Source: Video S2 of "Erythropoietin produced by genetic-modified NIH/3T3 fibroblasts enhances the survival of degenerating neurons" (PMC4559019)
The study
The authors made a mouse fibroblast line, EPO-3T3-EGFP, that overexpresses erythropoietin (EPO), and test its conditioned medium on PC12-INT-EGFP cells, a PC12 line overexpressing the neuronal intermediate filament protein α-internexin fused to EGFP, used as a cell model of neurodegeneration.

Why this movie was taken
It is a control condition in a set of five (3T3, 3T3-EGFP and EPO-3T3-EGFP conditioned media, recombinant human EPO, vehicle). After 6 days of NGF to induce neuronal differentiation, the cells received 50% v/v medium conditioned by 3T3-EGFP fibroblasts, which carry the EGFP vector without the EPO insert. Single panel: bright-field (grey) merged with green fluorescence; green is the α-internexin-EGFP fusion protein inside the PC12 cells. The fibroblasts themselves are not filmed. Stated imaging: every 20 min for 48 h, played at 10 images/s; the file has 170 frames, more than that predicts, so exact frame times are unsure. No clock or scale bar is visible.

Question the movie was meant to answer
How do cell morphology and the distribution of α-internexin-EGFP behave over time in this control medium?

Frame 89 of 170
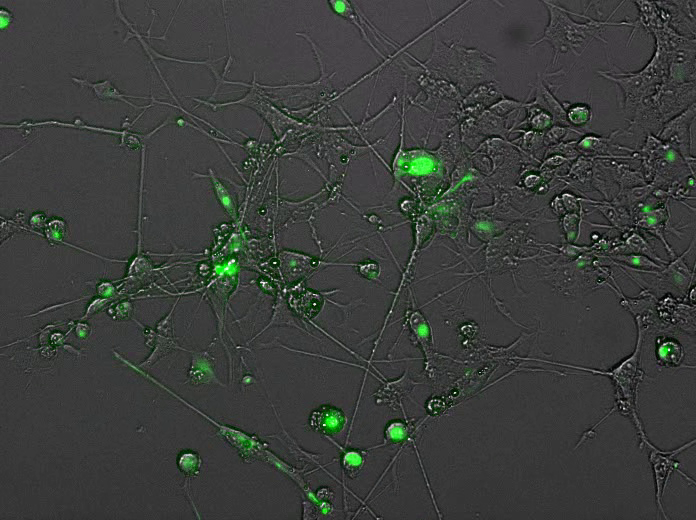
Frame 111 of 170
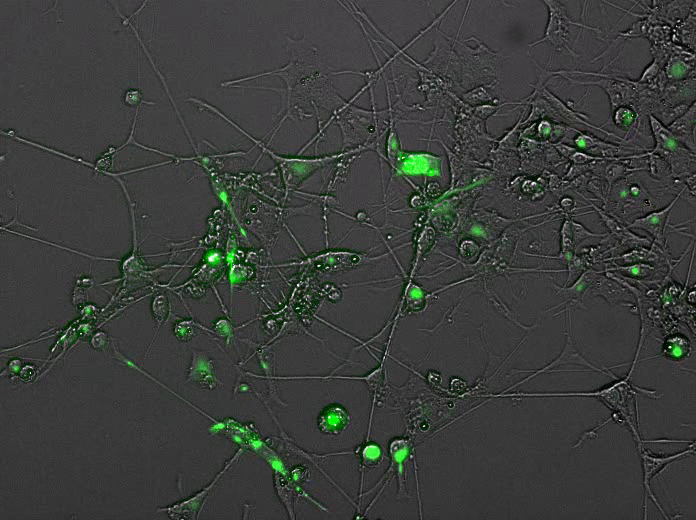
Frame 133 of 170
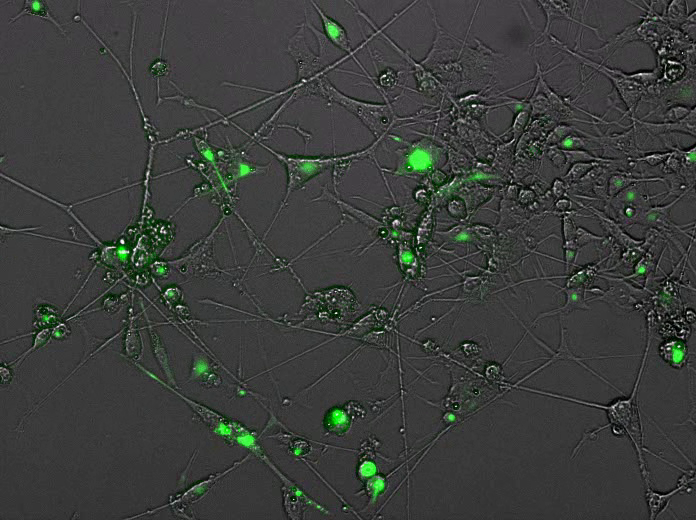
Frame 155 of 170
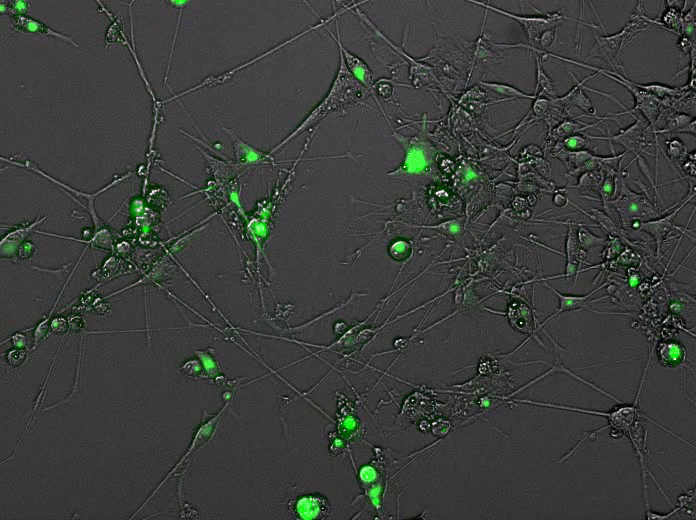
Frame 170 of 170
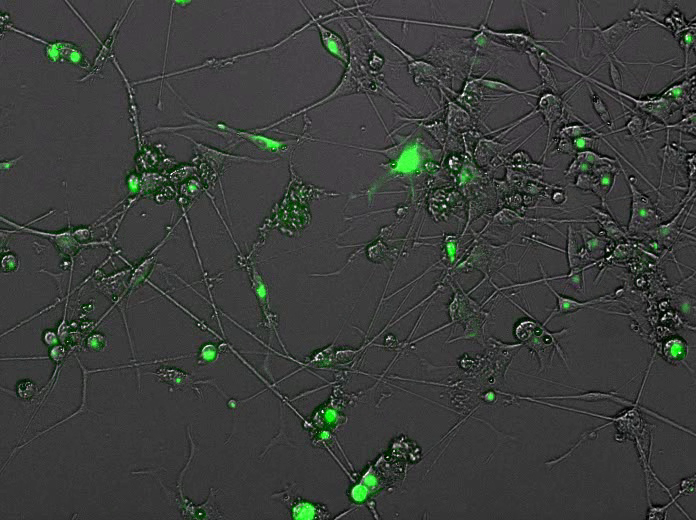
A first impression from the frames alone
Compact α-internexin disperses as the cell swells, before the signal is lost. Seen: a cell with a dense bright mass at 165 is a dim granular remnant at 170; the notes record an enlarged, dimmer intermediate at 166. The flat cell also loses its compact mass, becomes an evenly dim sphere at 34 and is granular by 37. Inference: a rigid insoluble inclusion should outlast membrane failure, so much of the protein may be soluble, quickly disassembled, or cleaved to release EGFP. Calcium-activated calpain is a plausible agent. EGFP quenching in an acidified cell could also darken it without leakage.

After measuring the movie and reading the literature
Protein clump spreads out before dying cells empty
In at least 7 of 16 cells that abruptly lost their green signal, the dense lump of filament protein first spread through a larger, evenly dim, swollen body with little loss of total signal; in six of those seven a sharp loss was then measured.

The first reader saw a dense green mass at frame 165 become a dim granular remnant at 170, with an enlarged, dimmer cell between. Every frame confirms it. Through 165 the cell is blebbed and a compact ball holds about half its green, the body around it being about ten times dimmer. At 166 it is a smooth-edged sphere filled with green. It stays so for three frames, then at 169 loses half its signal in one step as the outline fades.

On swelling, the lit area doubles and the peak falls, but total green does not (61.8k to 84.8k; the first value is a clipped lower bound). Then it drops from 76.7k to 36.6k. A neighbour is steady. An unlisted cell at 26-28 does the same. The reader's earlier cell at 31-36 is a weaker case: it loses a quarter to a third of its signal while still swollen.

Across five movies I counted 16 abrupt losses with the remnant in place. Seven meet a measured criterion of enlargement, dimming and a kept total; six of these then show a sharp measured loss. One more is borderline, one (vehicle, with an empty membrane ghost) is clear by eye but saturated, and seven do not meet it, including one hrEPO cell that keeps a bright residue. Measured cases occur in this movie, S1 and S4. The search looked for loss, so deaths in which the inclusion survives were missed; this is not a rate.

What is untested comes first in weight: no membrane dye, calcium signal, inhibitor, antibody or nuclear stain was filmed. Lytic death with leakage is the best reading, and the paper's propidium iodide counts show most cells in this medium are dead by 48 h. Calpain is plausible and up-regulated in this cell model. A soft mass, filament disassembly by other means, or a condensed soma re-expanding would look similar. Some protein remains as granules, so an undispersed fraction is possible.

The source text reports growing aggregates and dying cells in the controls, and disaggregation into neurites only with EPO. It does not describe terminal dispersal, and its claim is not refuted. I read the legend but not the image of Fig S3.

Swelling-driven dissolution of vimentin is published, as is leakage in secondary necrosis. Vimentin aggregates in giant axonal neuropathy cells resisted swelling, whereas compact α-internexin-EGFP here often does not. That contrast is the only fresh part: a new case of a known kind.

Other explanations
1. Condensed soma re-expanding with no true inclusion dissolving: about 30-35%, live. For: no nuclear stain in the movie. Against: green-poor body around the ball in A (one cell measured), and NF-M-positive perikaryal masses in Figs 3 and 4.
2. EGFP quenching by acidification without leakage: does not explain the conserved stage; could add to the final loss. About 7%.
3. Tag release: protease frees EGFP while α-internexin stays as a dark inclusion. Not excluded; the remnant granules could be that.
4. Defocus or optical thinning of an intact inclusion: under 5%; outline sharp, profile flat, neighbour stable.
5. Cell leaving the field: accounts for most automated candidates, which were discarded; the 16 counted keep a remnant in place.
6. Bleaching or display scaling: excluded for A by the steady neighbour.

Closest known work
Nearest: PMC11257561 (preprint, passages opened): live-cell vimentin spreads evenly within minutes of hypotonic swelling, driven by low ionic strength. Same: intermediate filament becomes diffuse on swelling. Differs: network not inclusion, imposed and reversible; filaments stayed intact when cells were permeabilised at normal ionic strength, which counts against a simple leak-dilution mechanism here.
PMC9664965 (passages opened): hypotonic stress breaks vimentin filaments by calpain in giant axonal neuropathy fibroblasts, while perinuclear aggregates persist. Contrast: here compact masses disperse in 7 of 16 counted losses. It cites Davis et al. 2019 on calpain-driven vimentin loss and rupture in pyroptosis, not opened.
PMC6755523 (passages opened): hypotonic vimentin loss by calcium and calpain.
PMC3428284 (passages opened): same cell model; GSK-3β inhibitor disaggregates α-internexin-EGFP over 6-12 h in treated cells; calpain 1/2 mRNA up. Differs: not at death.
PMC3282651 (passages opened): calpain activity up in the peripherin-EGFP model; inhibitor reduces death.
PMC8720079 (passages opened): dextran influx and efflux in secondary necrosis; a precedent for leakage.
PMC12964416 (listing only): swelling alters mutant huntingtin aggregation.
Left as new: the sequence seen with compact α-internexin-EGFP in spontaneously dying PC12-derived cells.

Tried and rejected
Automated loss search: most candidates were moving cells, rejected by eye. S3's 98 candidates were cut to 18 by stricter thresholds, so S3 is under-sampled. My earlier statements '7 of 8 main events' and '4 of 4 movies' rested on looks alone; under the measured criterion main is 5 of 8 plus B borderline, and other movies 2 of 4 plus S5 by eye. Measurements against the reading: t118 and S3 t32 lose signal at the same step as they dim; S4 t26 keeps a bright residue; four events have no intermediate; B loses about a quarter to a third while still swollen; 8-43% residue after loss. Totals in a check are not background-subtracted and some discs include neighbours (t84, S5). Pre-swelling totals in A, B, C and S5 are lower bounds through saturation. Cell A's volume change could not be measured (mask limited by disc). Rates by medium not attempted.

